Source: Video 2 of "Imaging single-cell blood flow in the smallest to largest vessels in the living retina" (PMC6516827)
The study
The authors use adaptive optics scanning light ophthalmoscopy, without dye or surgery, to image single blood cells in the retina of living, anaesthetised C57BL/6J mice, and measure their speed automatically.

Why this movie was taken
It shows the full recording (10 s) from one 25.3 µm arteriole. A single line, oblique to the vessel, was scanned at 15 kHz with 796 nm light (backscatter, no label), and successive lines were stacked side by side. Each frame is therefore not a picture of the vessel but a stretch of space-time image: space is vertical, time horizontal. Successive frames show different stretches of the recording. Each bright streak is a moving blood cell; the more vertical the streak, the faster the cell. Static features were subtracted. Top: space-time image. Bottom: the same image with automatically measured streak slopes drawn as lines, coloured by velocity (blue 5 to red 27 mm/s); regions with unreliable signal carry no line. Scale bars 4 ms (horizontal), 20 µm (vertical).

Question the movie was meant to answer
How does blood cell velocity vary over time and across the width of the vessel, and do the measured slopes match the visible streaks?

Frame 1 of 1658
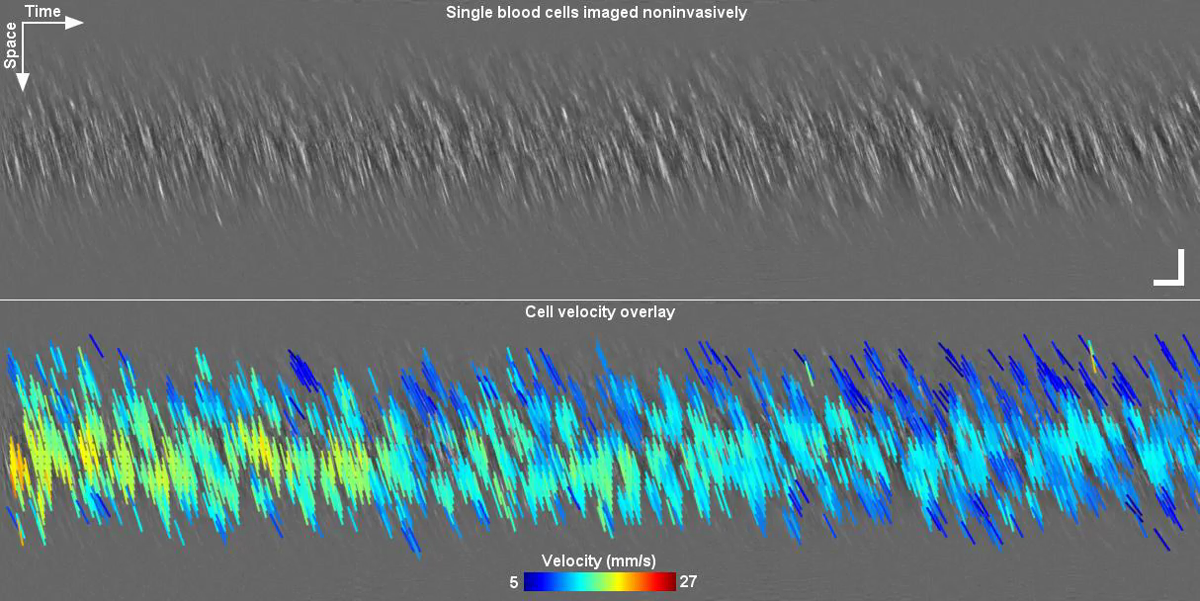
This retinal arteriole, 25.3 µm across, carries blood from the heart toward the capillaries. Most streaks are probably red cells, which vastly outnumber other blood cells and scatter near-infrared light. Each heartbeat sends a pressure wave along the arterial tree, while plasma viscosity and no-slip at the endothelium hold back cells near the wall. Because the scan line crosses the vessel obliquely, the space axis runs from one wall through the lumen to the other, so the recording tests both pulsatility and the velocity profile across the vessel.

At this moment the blood is decelerating. Over roughly 150 ms, judged from the scale bar, midstream cells slow from nearly 20 mm/s to about 11–13 mm/s, and their streaks become less steep. This fits the fall in flow after a systolic peak, though one stretch cannot yet establish a cardiac rhythm. Flow continues throughout, probably sustained by elastic recoil of upstream arteries. Cells toward both walls move more slowly than midstream, as expected for sheared, approximately laminar flow, but unequally: toward one wall many travel at 5–9 mm/s, while toward the other most still make 10–14 mm/s and only a few at the edge are slower. Neighbouring cells still differ in speed, perhaps partly because they lie at different depths. The measured slopes mostly follow the visible streaks; an isolated fast value among slow cells near one wall is probably a measurement error.

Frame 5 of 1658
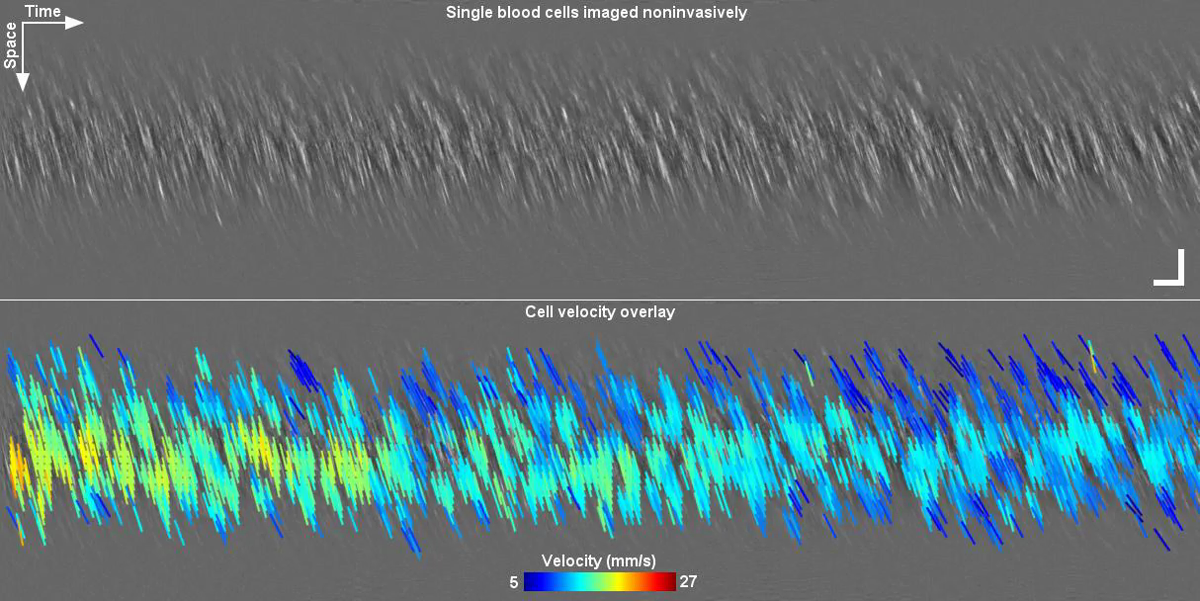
The blood shows no new behaviour here, because the same cells appear with the same streaks and measured velocities as before. The movie is still showing the same roughly 160 ms of flow, so no further time in the arteriole has been sampled. The match is therefore not evidence of steady flow, nor does it independently confirm the slowing midstream or the slower cells near the walls. Whether the deceleration is the falling phase of a cardiac pulse remains open until a later stretch shows the cells speeding up again.

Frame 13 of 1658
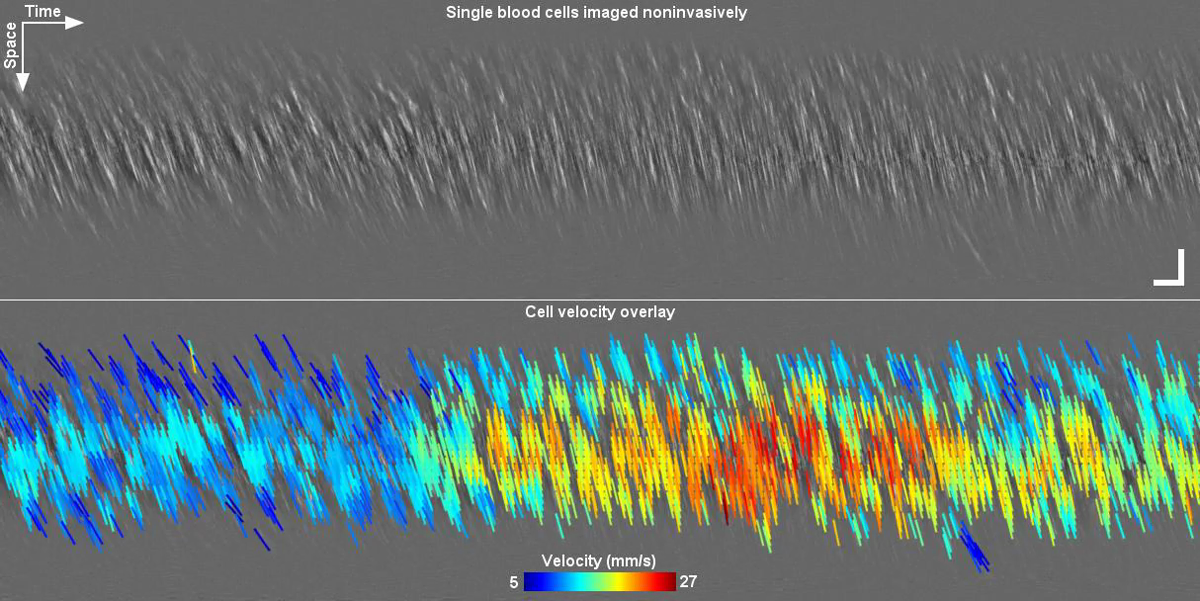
The arteriole now receives a fresh pressure pulse, and its blood speeds up across the whole lumen. Midstream cells bottom out near 10–12 mm/s, jump to about 18–20 mm/s within roughly 15–20 ms, and peak around 23–25 mm/s some 45 ms after the upturn. They then start slowing, to mostly 16–20 mm/s. This quick rise, against the earlier slow fall, strongly supports ventricular ejection followed by diastolic run-off, although a second peak is needed to establish the rhythm.

Cells near the walls speed up almost simultaneously, many from 5–8 to 10–14 mm/s, yet remain slower than midstream. This is expected in such a small vessel, where viscosity dominates inertia and the whole profile follows the driving pressure almost instantly. The streaks steepen with the measured speeds. At the outer edge of one side, a cell at about 6 mm/s leaves a visibly shallower streak, so this value is probably real, from blood slowed beside the wall.

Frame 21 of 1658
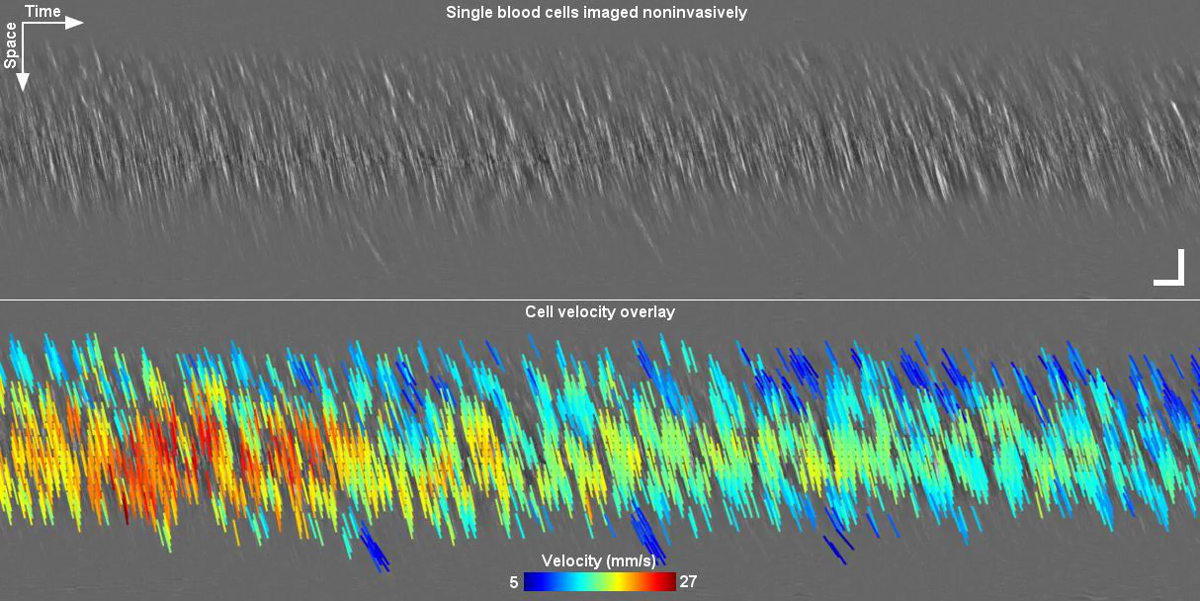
The arteriole is running down after the pressure pulse, and the slowing is front-loaded. Midstream cells fall from about 23–25 mm/s to 17–19 within roughly 30 ms, then take about another 100 ms to drift down to around 13–15 mm/s. The decline is uneven, but no new upstroke appears. This shape fits the end of ejection followed by elastic recoil of upstream arteries, which discharge stored blood through the downstream resistance and keep the cells moving. Midstream flow still exceeds the 10–12 mm/s reached before the last pulse, so diastole is probably incomplete, and the rhythm remains untested.

Cells near the walls slow too, with many on one side returning to 5–8 mm/s, so the profile across the lumen sinks together. On the other side, more cells at about 5–7 mm/s follow the earlier slow one at the outermost edge. The clearest leaves a matching shallow streak, strengthening the case for a genuine slow layer beside the endothelium.

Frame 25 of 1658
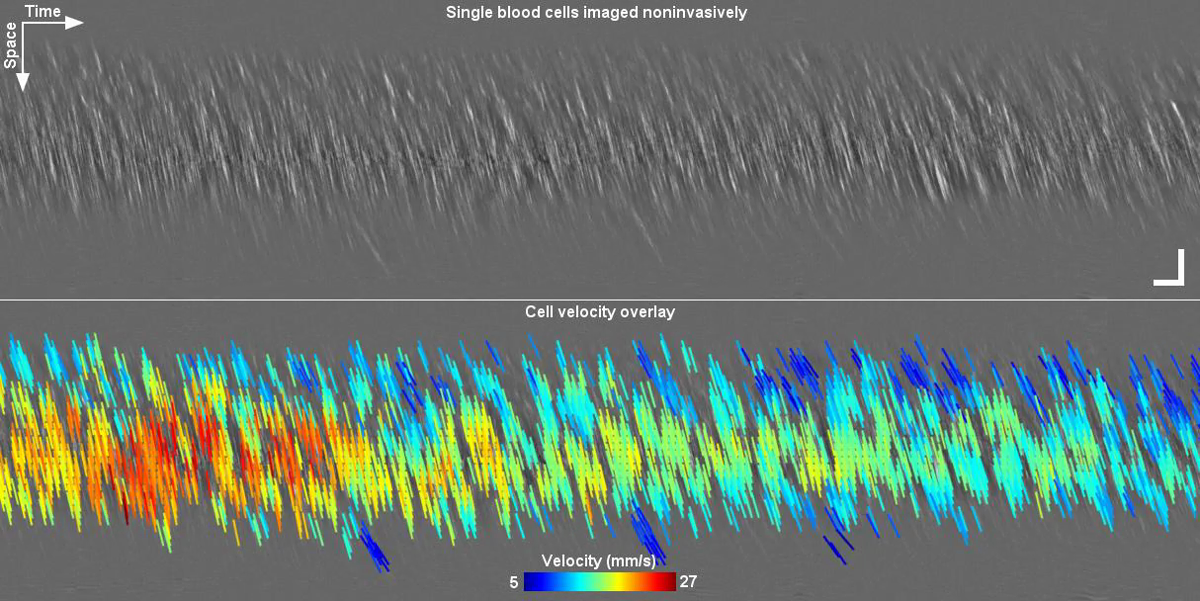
The arteriole shows no new behaviour here: the same cells leave the same streaks with the same measured speeds, so this is still the roughly 160 ms of run-off already described. The unchanged picture does not mean that flow has steadied, and it adds no second observation of the early rapid slowing or of the slow cells beside the wall. The next stretch must show whether midstream cells, last seen at about 13–15 mm/s, keep drifting toward the 10–12 mm/s reached before the previous upstroke or are accelerated by another pulse, which would allow a first estimate of the cardiac interval.

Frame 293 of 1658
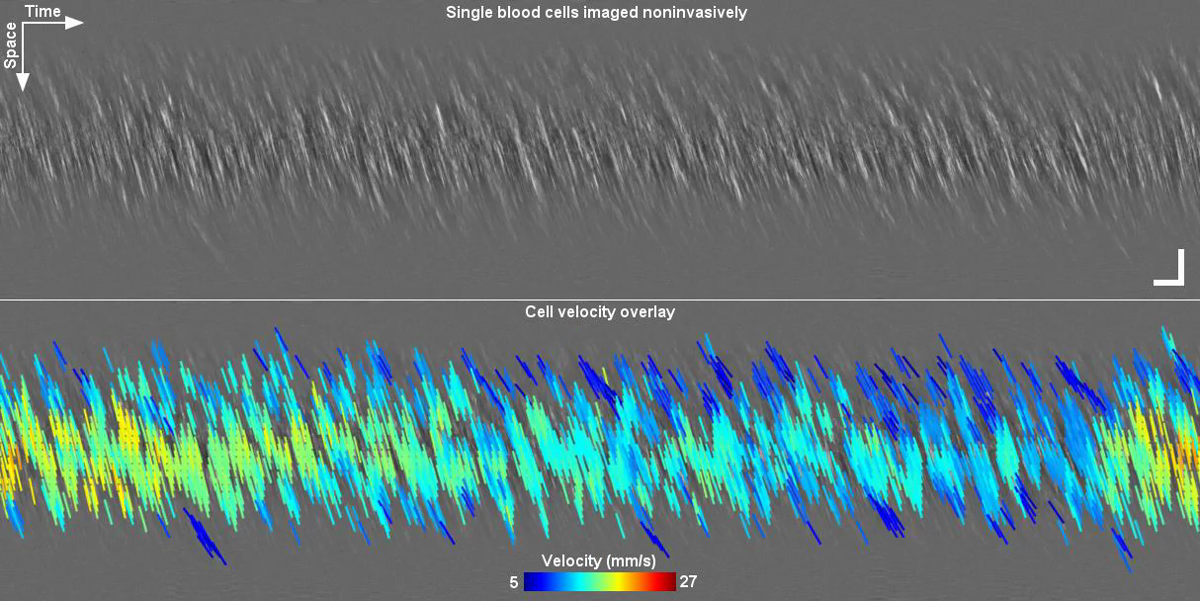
The arteriole is now finishing diastolic run-off and receiving its next pulse. Midstream cells slide from about 16–18 mm/s to roughly 11–13, then, in the last 15–20 ms, accelerate toward 18–20 as their streaks steepen. Since the first pulse the heart has driven about ten more upstrokes, so the rhythm left open earlier is cardiac.

That rhythm was not steady. Early intervals lasted about 280–300 ms, one stretched to about 370 ms and let midstream flow sink to about 9 mm/s, and the beats then quickened to about 235 ms, or 255 per minute, with troughs recovering to 11–13. This is plausible for a heart slowed by anaesthesia; mice under ketamine–xylazine averaged about 254 beats per minute [PMC10390160], although the agent used here is not stated. Flow bottomed out lowest after the longest wait, as expected when the elastic arteries drain further before the next ejection. Peaks changed little, averaging about 22–24 mm/s midstream.

Near one wall, many cells again sink to 5–7 mm/s in late diastole before recovering with midstream. At the opposite outer edge, occasional cells near 5–6 mm/s still leave matching shallow streaks, so the slow layer persists beat after beat, as expected from wall drag.

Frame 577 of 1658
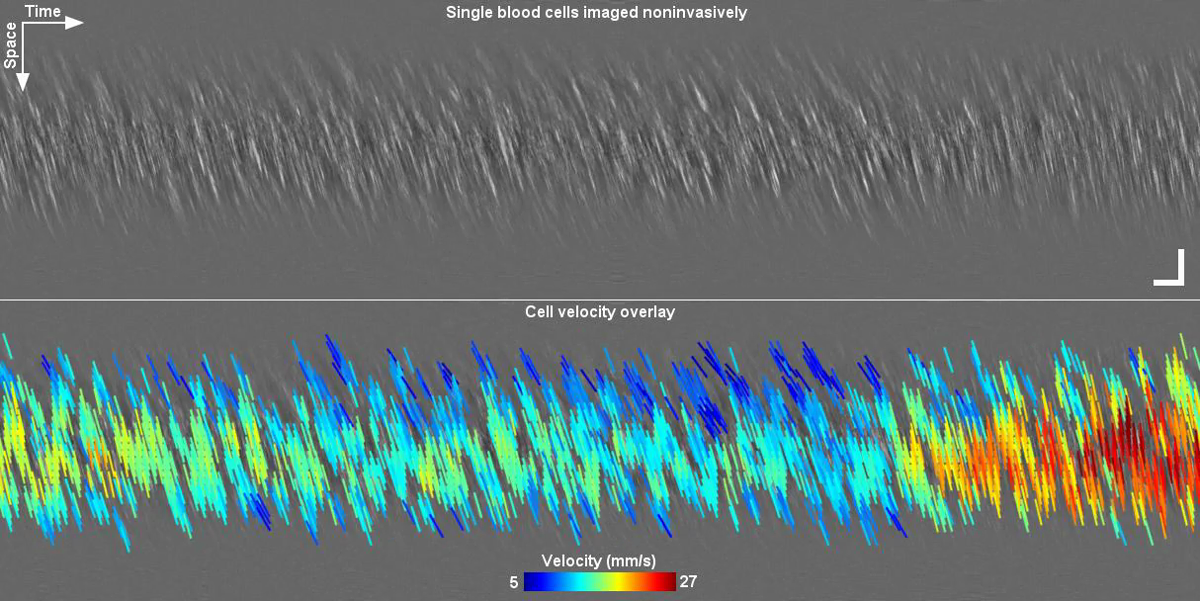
The heart has settled into a regular run of about eleven beats roughly 235–250 ms apart, and it now drives this arteriole with stronger pulses. Through the latest beat, midstream cells reach about 25–27 mm/s, fall to 17–19 within roughly 30–40 ms of the peak, then drift down to 11–14. They then accelerate again to about 24–26 mm/s within some 40 ms, as their streaks steepen.

Midstream peaks climbed from about 23 to 25 mm/s, and troughs mostly stayed at 11–13.5, above the 9–11 of the opening beats, so average flow is higher than at the start. The peaks climbed while the interval held near 235 ms, before it lengthened slightly to 245–250, so longer filling does not explain them. Higher arterial pressure or relaxed downstream arterioles could, with breathing as another influence; neither pressure nor diameter is measured. The frequent pulses also leave less time for run-off, which helps hold the troughs up. The fastest values lie close to the top of the velocity scale.

The flow profile is preserved: many cells near one wall sink to 5–7 mm/s in late diastole, then rise with midstream but remain slower, consistent with viscous wall drag.

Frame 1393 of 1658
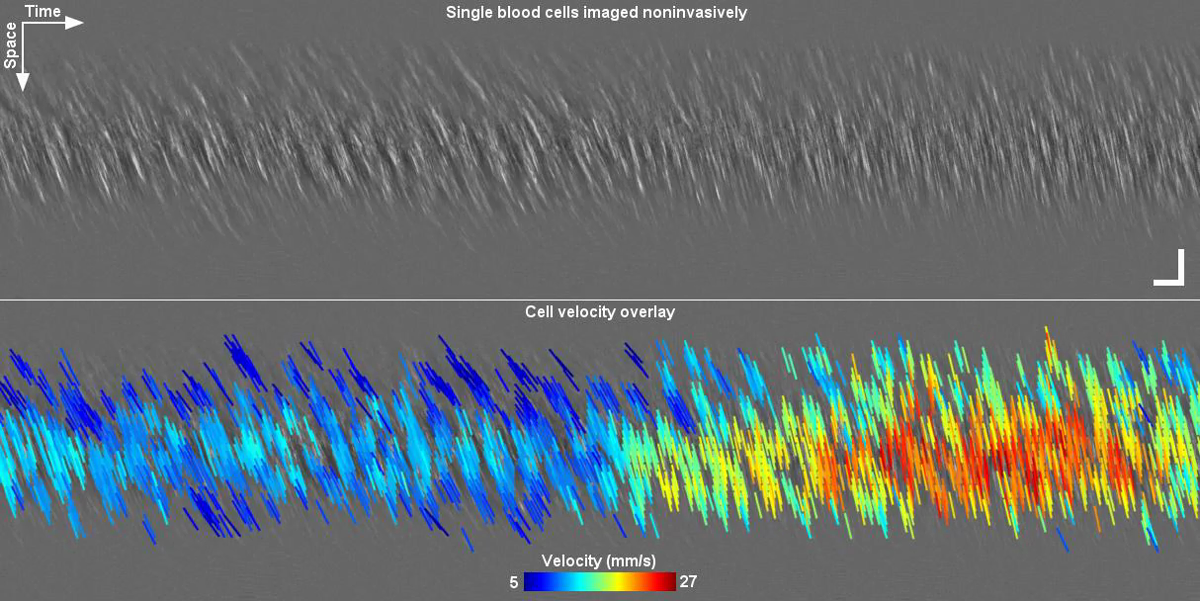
The heart now leaves this arteriole a longer run-off between pulses, and flow falls further before each recovery. The movie restarts near frame 610 and replays its first 5.8 s, so new blood flow appears only after about frame 1216. There the regular rhythm breaks abruptly: after an interval of about 250 ms, two successive beats take about 370 and 385 ms, and midstream flow drains to about 9–10 mm/s. The heart then settles at about 300–310 ms, or about 200 beats per minute. In the latest beat, midstream cells sink to about 9–12 mm/s before accelerating within some 50 ms to an average near 22, the fastest at about 25, then begin to slow.

So abrupt a change, from one beat to the next and close in length to the long early interval, points to vagal slowing, perhaps linked to breathing, more than to deepening anaesthesia. The pulses after the two long waits are no stronger than those before them, so extra filling did not visibly raise peak flow. Midstream flow is also about 1 mm/s lower than in the faster run at the same delay after the upturn, so lower arterial pressure or greater downstream resistance may add a little, but the longer wait accounts for most of the drop. Pressure and diameter are not measured.

In the trough, more cells on both sides slow to 5–7 mm/s, leaving matching shallow streaks, then speed up with midstream. The profile therefore still rises and falls as a whole, although the slowest cells approach the scale's lower limit.

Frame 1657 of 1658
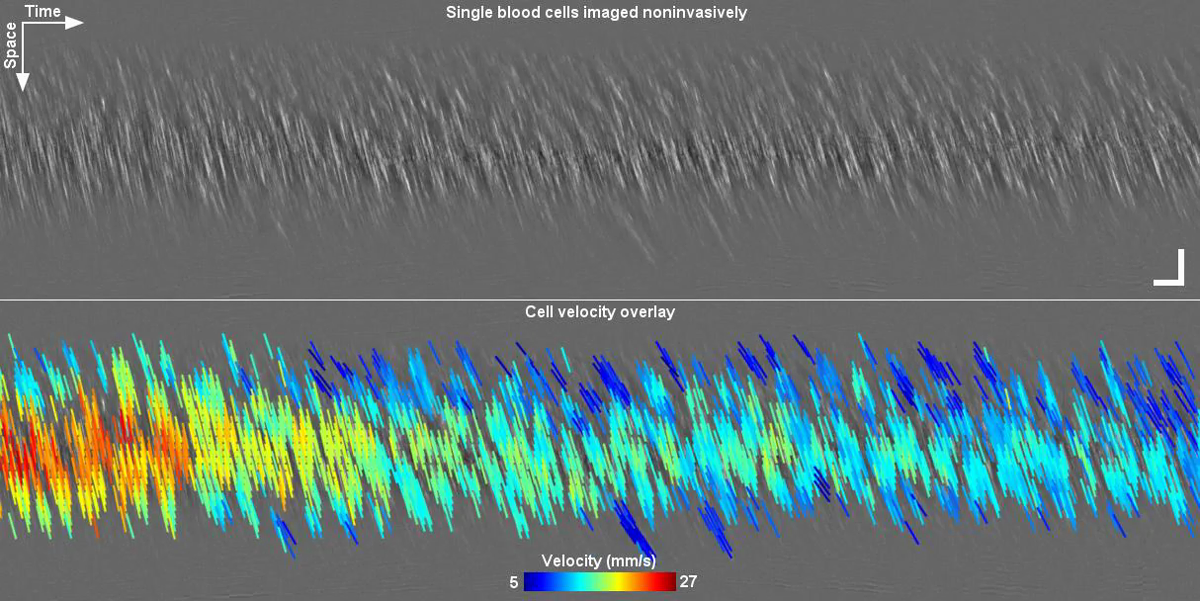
The arteriole ends the recording in run-off from one more complete pulse. Midstream cells had sunk to about 8–11 mm/s, rebounded within some 50 ms to an average near 22, with the fastest near 25, fell to 17–19 within roughly 30 ms of the peak, and then drifted to 11–13 about 200 ms after the upturn. The heart has held intervals of about 280–300 ms through these last beats, so the slower rhythm persisted without lengthening further. Troughs of 9–11 mm/s recur, as expected with long run-offs, and midstream peaks average 21–23.5 mm/s, about 2 mm/s below the fast, regular run. Longer run-off therefore explains the troughs, but slightly lower arterial pressure, weaker ejection or higher downstream resistance cannot be excluded. The last beat is cut off before its trough.

Across the lumen, many cells toward one wall drop to 5–8 mm/s early in the run-off, while most on the opposite side keep pace closer to midstream, so the profile is lopsided, perhaps from upstream branching. Beyond that faster side, a few isolated cells leave long, shallow streaks matching 5–6 mm/s. They probably skirt the endothelium in a cell-poor plasma layer. One slow cluster amid faster cells may lie at another depth, or be mismeasured.

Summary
The heart drives red cells through this retinal arteriole in pulses, and recoil of upstream arteries probably keeps them moving between beats. Midstream cells slow in the opening stretch, bottom out near 10–12 mm/s and then accelerate within about 50 ms to an average near 22, the fastest reaching 23–25 mm/s (frame 13). They fall to 17–19 within roughly 30 ms, then drift down over 100 ms or more (frames 21–25). The movie restarts near frame 610 and replays its first 5.8 s, so frame 293 lies near 2.8 s of the recording, frame 577 near 5.4 s, frame 1393 near 7.4 s and frame 1657 at the end, 9.9 s. In that time the heart delivers 36 upstrokes, on average 273 ms apart (220 per minute). Intervals run at 275–300 ms with one of 370 ms in the first 1.7 s, hold near 235 ms from 2.7 to 5.2 s, jump to 370–385 ms for two beats near 6 s, then stay at 280–310 ms. Average midstream peaks lie between 21 and 26 mm/s; troughs are 9–11 when beats are far apart and mostly 11–13.5 when they are close. Flow never stops or reverses. Cells toward the walls rise and fall together with midstream cells but more slowly, as expected where viscosity dominates inertia. The recording ends during another run-off (frame 1657).

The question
Midstream velocity varies about two-fold with each heartbeat (1.8- to 2.5-fold), clearly shown by the upstroke in frame 13, the run-off in frame 25 and the later beats in frames 293 and 577. Across the lumen, midstream cells are fastest and cells near one wall often slow to 5–8 mm/s, so the profile is also clearly visible. Its exact shape is only partly answered: depth is mixed, outer cells are sparse, and speeds outside 5–27 mm/s cannot be read from the scale. The measured slopes match the streaks, which steepen with each pulse and stay shallow beside the walls (frames 13, 25, 1657). Slopes estimated separately from the unmarked streaks agree closely (correlation about 0.92, typically 1–6% lower), best midstream and least well beside the wall with the slower cells. Occasional isolated outliers remain (frame 1), and agreement with the streaks does not test the absolute calibration.

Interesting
1. The heart's rhythm shifts between a slower and a faster state rather than slowing steadily. Average midstream flow is about 17 mm/s during the fast, regular run and about 15 before and after it, and troughs deepen as intervals lengthen. The two long beats near 6 s begin abruptly, which suggests vagal or breathing-linked slowing more than deepening anaesthesia. I am confident of the intervals, not of the cause. Simultaneous ECG, breathing, arterial pressure and vessel-diameter recordings, with and without vagal blockade, would test this.

2. The profile is lopsided, and isolated slow cells travel beyond the faster side in several beats. Nearby branching could skew the flow, while the outer cells may be entering a cell-poor layer beside the endothelium. The asymmetry is convincing, its cause uncertain. Scanning several sites and depths, with labelled plasma and endothelial glycocalyx, would test this.

3. The run-off has a fast and a slow phase with no consistent second rise between them: midstream flow averaged over beats falls from about 23 to 18 mm/s within 40 ms of the peak, then declines smoothly. Small wiggles in single beats do not recur at a fixed delay. A dicrotic or reflected wave is therefore weak or absent here, perhaps because it is damped upstream. Imaging the central retinal artery and this arteriole against the same ECG would show where it is lost.

